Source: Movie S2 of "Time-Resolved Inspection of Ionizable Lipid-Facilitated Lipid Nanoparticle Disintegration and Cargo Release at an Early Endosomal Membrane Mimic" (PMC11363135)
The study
A cell-free experiment. LNPs (average diameter 140 nm) containing the ionizable lipid DLin-MC3-DMA and eGFP mRNA are tethered by biotin-NeutrAvidin to a flat, negatively charged lipid bilayer on nanoporous silica. The bilayer mimics the charge of the early endosomal membrane. The authors acidify the flowing buffer stepwise (pH 7.5, 6.6, 6.0, 5.6) and watch individual LNPs.

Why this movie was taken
It covers the step from pH 6.6 to 6.0; liquid exchange takes under 1 s, but the frame at which it happens is not stated. It is a single-panel TIRF (surface-selective fluorescence) recording at about 3 frames per second; the printed clock runs from 0.0 to 124.2 s. Green spots are fluorescence from tethered LNPs, most likely the rhodamine-labelled lipid Rhod-DOPE (the caption says only LNP emission; the mRNA carries Cy5, a separate channel). The bilayer is not visible as a separate structure. Scale bar 5 µm.

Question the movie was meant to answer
Does the fluorescence of individual tethered LNPs change at this pH step, and if so, when, how quickly and in how many of them?

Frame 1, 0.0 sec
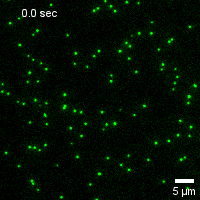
Each spot is a single lipid nanoparticle, or occasionally two close neighbours: an mRNA core packed with the ionizable lipid DLin-MC3-DMA and wrapped in a lipid shell, held by biotin-NeutrAvidin to a negatively charged bilayer that stands in for the early endosomal membrane. In cells, endosomal acidification protonates MC3, whose apparent pKa in LNPs is known from other work to be about 6.4. The particle turns cationic, is drawn to anionic lipids and may fuse with the membrane, giving its mRNA a route to the cytosol. The step from pH 6.6 to 6.0 spans that pKa, so it should shift MC3 from partly to mostly charged. If a particle fuses, its labelled lipid, probably Rhod-DOPE, should drain into the bilayer and dilute, perhaps after a brief flash as the dye dequenches or moves deeper into the evanescent field.

For now the particles look intact and docked, presumably still at pH 6.6. Roughly a hundred compact, separate spots stand on a dark membrane, with no spreading halos that would betray lipid escaping. Their brightness differs severalfold, probably reflecting particle size and label content. One frame cannot show whether they are immobile, or whether some fused earlier and are already gone.

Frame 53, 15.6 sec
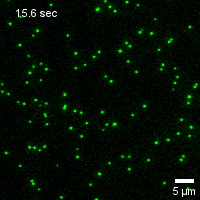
The particles remain intact while some wander across the membrane, which shows that the bilayer is fluid and that NeutrAvidin holds them to lipids free to move within it. Over 15.6 s about a dozen of roughly a hundred shift more than 0.5 µm and half of those 1–2 µm, in different directions, so this looks like tethered diffusion rather than drag by the flow. Most others, including many of the brightest, hardly move; probably they have more tethers, or sit at pinned spots on the porous support. The mobile ones diffuse at roughly 0.005–0.05 µm²/s, some hundred times slower than the 3 µm²/s measured for lipids in a similar bilayer (PMC12673520), as expected if several anchors share the load.

One dim particle drifts about 4 µm to a brighter neighbour and is no longer resolved from it; close approach is enough to explain this, without fusion between them. No particle clearly flashes, spreads a halo or fades for good. Either the pH is still 6.6, or MC3 protonation has not yet triggered lipid transfer.

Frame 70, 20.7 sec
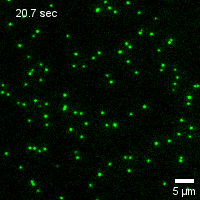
One nanoparticle has now probably fused with the bilayer, the first such event visible here. A moderately bright particle near the edge of the field is compact until 16.8 s. At 17.1 s its light spreads into a micrometre-wide haze and its summed signal briefly rises by about a third; by 17.4 s the compact core is gone and by about 18 s the haze is too. A particle that simply detached should neither brighten nor leave a halo, whereas labelled lipid entering a fluid bilayer should spread and dilute this fast, and could brighten as the dye dequenches or moves nearer the surface. MC3 charging could be the trigger, but one fusion among roughly a hundred particles cannot date the arrival of pH 6.0, since an occasional particle might also fuse at 6.6.

A much dimmer particle drops out after 19.8 s without a clear halo; bleaching, detachment or its weak signal could explain that. The other particles stay compact and some keep wandering. One close pair has drawn into a single unresolved spot, which again requires only proximity. Whatever the pH, most particles have not released their lipid.

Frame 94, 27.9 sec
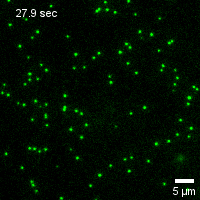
Fusion has become more frequent: probably five particles released their lipid in about 7 s, against one convincing case in the first 20.7 s. In the central cluster, one bright particle gives way to a haze at 21.3 s, a neighbour about 2 µm away at 24.0 s and a third nearby at 26.1 s. In a close pair near the edge of the field, one member fuses at 26.4 s and the other at 27.9 s, leaving a halo 3–4 µm wide. Each compact particle becomes haze within a frame or two, about half a second, and the haze thins over the next second, which fits labelled lipid diffusing freely in the bilayer.

This rise suggests that pH 6.0 has arrived and charged more MC3, although the numbers are small. The staggered timing implies a barrier each particle crosses at its own moment. Spilled MC3 may prime neighbours, but chance clustering could explain this too. A dim spot persists at the first site; it is most likely the dim particle that drifted there in the first 10 s, still unfused although its partner spilled lipid beside it. Most particles remain compact, and the wanderers are still moving.

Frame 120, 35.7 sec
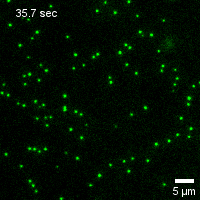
Particles keep fusing at about the same pace: probably five release all or much of their lipid in these 8 s, so the earlier rise has neither died away nor become a synchronous wave. The last halo has dispersed by 29.1 s. Two particles in a small cluster go at 31.5 and 33.9 s. A touching pair fuses one member at a time, at 34.2 and 35.7 s, the second leaving a haze 4–5 µm wide; the partner outlasted its neighbour's release by 1.5 s, so even contact with freshly spilled lipid does not force immediate fusion. This pattern fits pH 6.0 with stochastic crossing of a fusion barrier, although the exchange still cannot be dated.

One particle with no resolved neighbour drops abruptly, at about 34.2 s, to a dim compact spot at the same site, roughly 40% as bright. This is the first good case for incomplete lipid transfer, perhaps outer-shell lipid mixing that leaves a labelled core, though a faint unresolved neighbour is not excluded. The label cannot show whether mRNA got out. Elsewhere, two touching particles separate again, both intact, so contact alone does not merge them. Most particles remain unfused.

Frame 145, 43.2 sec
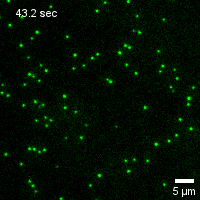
Fusion has picked up: about ten particles disappear in 7.5 s, roughly twice the previous pace, and the releases leave a haze that lasts about a second. A particle near the field's edge gives way to a haze at 36.3 s, one in the central cluster at 39.0 s and another isolated one at 40.2 s. At about 41.4 s one member of a tight pair and a particle about 5 µm away release within a frame of each other, leaving overlapping haze that spans both sites and has largely dispersed by 43.2 s.

Some wanderers have also stopped. One that roamed about 3 µm earlier becomes fixed at around 36–38 s, and another stands still for several seconds before it fuses at about 41 s. Charged MC3 gripping the anionic lipids would do this. In other work on such particles, mobility falls as the pH goes from 6.5 to 6.0 (PMC12673520).

Both changes strengthen the case that pH 6.0 has arrived. Losses occur across the field, so a shared trigger explains them better than spilled lipid priming neighbours, though near-simultaneous nearby losses leave some room for that. The surviving pair member stays compact and one particle wanders past a neighbour intact. Most particles are still unfused, probably reflecting differences in tethering, surface composition or simply chance.

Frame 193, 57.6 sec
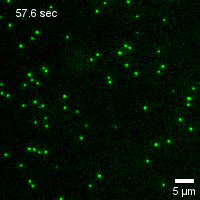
The particles keep fusing one by one: about fifteen disappear in 14.4 s, a slightly slower rate than before, leaving roughly seventy. The pace is uneven, with only a few losses up to 50.4 s and about ten afterwards, which is still compatible with chance. Three neighbours go separately, by 48.0, 52.8 and 55.2 s, while a fourth close by survives. Such staggering fits each particle crossing its own barrier under a common acid trigger. Two more, 3–4 µm apart, are lost at 56.7 and 57.3 s, leaving labelled lipid as a haze several micrometres wide, so local coupling remains possible.

Meanwhile the wanderers are stopping: the share moving more than about a quarter of a micrometre in 3 s has fallen from nearly a fifth to under a tenth. Particles followed throughout also stop, so this is not only loss of the mobile ones, and some halt ten seconds or more before they fuse. The likely order is that charged particles grip the bilayer first and fuse later.

Two close pairs now end as single dim spots. Each already included a dimmer member beforehand, so an unfused neighbour can explain the remnant there. The film between the particles also brightens slowly, as expected if released lipid stays in the membrane.

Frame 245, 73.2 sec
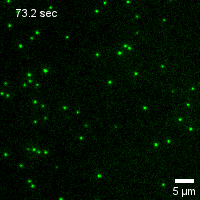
The particles keep fusing one at a time: about twelve lose all or much of their label in 15.6 s, leaving about sixty. The loss is roughly 1% of surviving particles per second, slightly below the last interval, but the difference is within chance. Such a steady trickle fits MC3 charging that lowers a fusion barrier without abolishing it. Isolated particles release labelled lipid as spreading haze by 60.3 and 62.7 s, and a pair member does so by 65.4 s. Four particles go between 68.1 and 70.5 s, including one of the brightest, whose neighbour under 2 µm away stays compact despite the spilled lipid.

The survivors have now almost all stopped wandering: by about 65 s those followed from the start barely move. Fusion therefore continues among particles already fixed in place, so gripping the membrane precedes lipid release rather than replacing it.

At 72.6 s one particle in a row of four drops within a frame to a dim remnant, with faint haze around it. No dim neighbour was resolved there beforehand, so incomplete lipid transfer regains some support. Elsewhere, two particles draw into one brighter spot, probably by proximity alone, since neither loses its label.

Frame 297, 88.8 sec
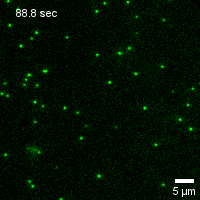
The particles keep fusing at their slow, steady pace: seven more disappear in 15.6 s, leaving about fifty. That is just under 1% of survivors per second, so a single, roughly constant barrier still fits, as MC3 would create if its charging lowers the barrier without removing it. Losses stay scattered: one goes by 78.3 s, one by 81.0 s, three by 83.7 s and two by 88.8 s.

In the row of four, the end particle opposite the dim remnant spreads into haze by 83.7 s and has dispersed by 86.1 s. An inner member follows at 88.8 s, leaving haze about 3–4 µm wide. The remaining particle stays compact after release on both sides, each under 2 µm away, so spilled lipid does not compel fusion, though the row's clustered losses could still reflect local priming or membrane composition.

The remnant stayed dim but compact through 86.1 s, so it is not lipid still draining. It could be an incompletely transferred particle or a previously hidden neighbour.

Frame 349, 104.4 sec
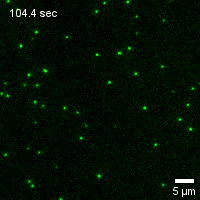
Fusion has probably slowed: four particles lose all or much of their label in 15.6 s, against seven before. Just under fifty spots remain, counting dim remnants. With so few events chance could explain the dip, but it would also fit a mixed population whose more fusion-prone particles have already gone.

Two losses look complete. One of the few particles still moving approaches a neighbour and releases its lipid as a brief haze at 94.5 s, leaving the neighbour intact and no brighter. An isolated particle gives way to haze at 102.3 s. Two others, far apart, drop to dim, compact remnants, at about 97.5 and 99.3 s, and stay that way; the first is a former wanderer that had stopped long before, and it looks diffuse for about a second before a compact dim spot remains. Slow bleaching would not make such steps and neither had a resolved neighbour, so incomplete lipid transfer gains support, though hidden second particles remain possible.

In the old row, the haze has dispersed by 91.5 s. One member left no residue, while the earlier remnant and the intact survivor persist, suggesting that particles differ in how much lipid they release.

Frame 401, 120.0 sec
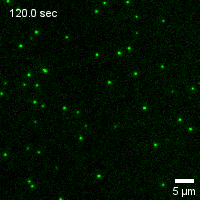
Fusion has nearly stalled: two particles disappear in 15.6 s, leaving somewhat under fifty spots, nearly half the starting number. One isolated particle turns to haze at 105.9 s and is gone within about a second. One member of a close pair goes at 112.8 s with only a faint, short-lived haze, while its partner less than 2 µm away stays compact. The light does spread at both sites, so these too are probably fusions rather than detachments.

After four losses in the last interval, two more against the six or seven expected at the earlier rate make a real slowdown more likely. That argues against the single constant barrier I favoured at 88.8 s. Probably the fusion-prone particles have gone, although spilled cationic MC3 could also be neutralising the anionic bilayer; in related work on MC3 particles, such neutralisation was proposed to limit further attachment (PMC9798854).

The survivors stay fixed, most shifting by only a few hundredths of a micrometre and none by more than about 0.2 µm. They have been this still since about 65 s, well before fusion slowed, so their arrest alone does not explain the slowdown. Dim remnants persist, consistent with stable, partly emptied particles.

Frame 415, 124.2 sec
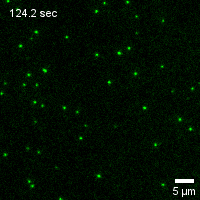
No further nanoparticle fuses in these last 4.2 s: all of the somewhat under fifty spots persist, without haze, and the dim remnants flicker only within noise. At the earlier rate about two losses would be expected, so this gap alone proves little. Together with the previous interval, however, two losses in some 20 s against eight or nine expected strengthens the case for a real slowdown. The survivors probably face a higher barrier at this pH, through differences in composition, tethering or local membrane charge.

They also stay still, shifting less than 0.1 µm where the early wanderers' diffusion would give roughly 0.3–0.9 µm. This supports tight binding or pinning, but shows that holding the membrane is not enough to fuse.

Overall, roughly half the particles lost their label individually, mostly after about 21 s, each turning to haze within a fraction of a second and the haze dispersing within a second or two. The film between the particles is brighter than at the start, so much of that label has stayed in the membrane. That fits MC3 charging promoting stochastic fusion, while mRNA escape remains untested here.

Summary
Each nanoparticle, an mRNA core in a lipid shell, starts tethered to an anionic bilayer mimicking the early endosomal membrane. Acid should protonate MC3, making particles cationic and drawing them toward anionic lipid. At first somewhat over 100 spots stay compact and nearly a fifth wander, a few by 1–2 µm or more. The first clear fusion comes at 17.1 s: the particle gives way to a haze that disperses, as expected if labelled lipid enters the fluid bilayer and dilutes. Losses become frequent after about 21 s and peak around 36–58 s at just over 1% of survivors per second. Between about 30 and 65 s the wanderers stop, several of them well before they fuse. Particles go one by one across the field, often beside neighbours that stay intact. Losses slow after about 90 s, with only two in the last 20 s. Somewhat under fifty spots remain, several of them dim remnants. This fits acid making particles grip the membrane and lowering a barrier that each crosses by chance, from a population of unequal readiness.

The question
Yes: about 55–60 of somewhat over 100 spots (roughly 55%) lose all or much of their label, nearly all after about 21 s. Each compact spot becomes haze within about half a second, and the haze disperses within a second or two; in most isolated cases the summed light rises for a frame or so at release, as dequenching or approach to the surface would cause. Nearly all of some twenty losses examined frame by frame leave haze, the film between particles brightens from about 35 s to 85 s, and the field's total light does not fall although half the spots vanish. Detachment or bleaching cannot account for that; most of the label stays in the bilayer. Haze at 17.1, 27.9, 57.6 and 88.8 s shows the release, and comparing 0.0 with 124.2 s gives the extent. "When" is answered only partly: the median loss falls some 35 s after the first, close to the 36 s reported for similar particles at pH 6.0, where the first fusion came within seconds of the exchange (PMC12673520). That would put the exchange shortly before 17 s, but nothing in this movie reports pH. It does not test mRNA release.

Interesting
1. Wandering particles stop before or without fusing. Several that moved 1–3 µm early become fixed between about 30 and 60 s; some fuse 10–45 s later, others never do. In a companion recording of another field of tethered particles, whose pH I could not confirm, about a fifth keep wandering for five minutes, so arrest is not simply a matter of time. Fairly sure of the order; test by continuous tracking with a pH dye, on bilayers of different anionic lipid content.

2. Some particles drop in one step to dim, stable remnants without a resolved neighbour, including one arrested wanderer (compact at 88.8 s, dim at 124.2 s). This could be partial lipid transfer leaving a labelled core. Moderately sure, since other remnants clearly had a dim partner beforehand; test by imaging Rhod-DOPE and Cy5-mRNA together and counting bleaching steps.

3. Fusion slows while many particles remain. Either fusion-prone particles are used up, or spilled MC3 neutralises the bilayer. In another recording of what is evidently the same field afterwards, probably the next acid step, the survivors stay fixed and nearly all persist for two more minutes, so they are not merely waiting their turn. The slowdown is fairly sure, its cause is not; test by varying particle density, and by adding fresh particles to a used bilayer.

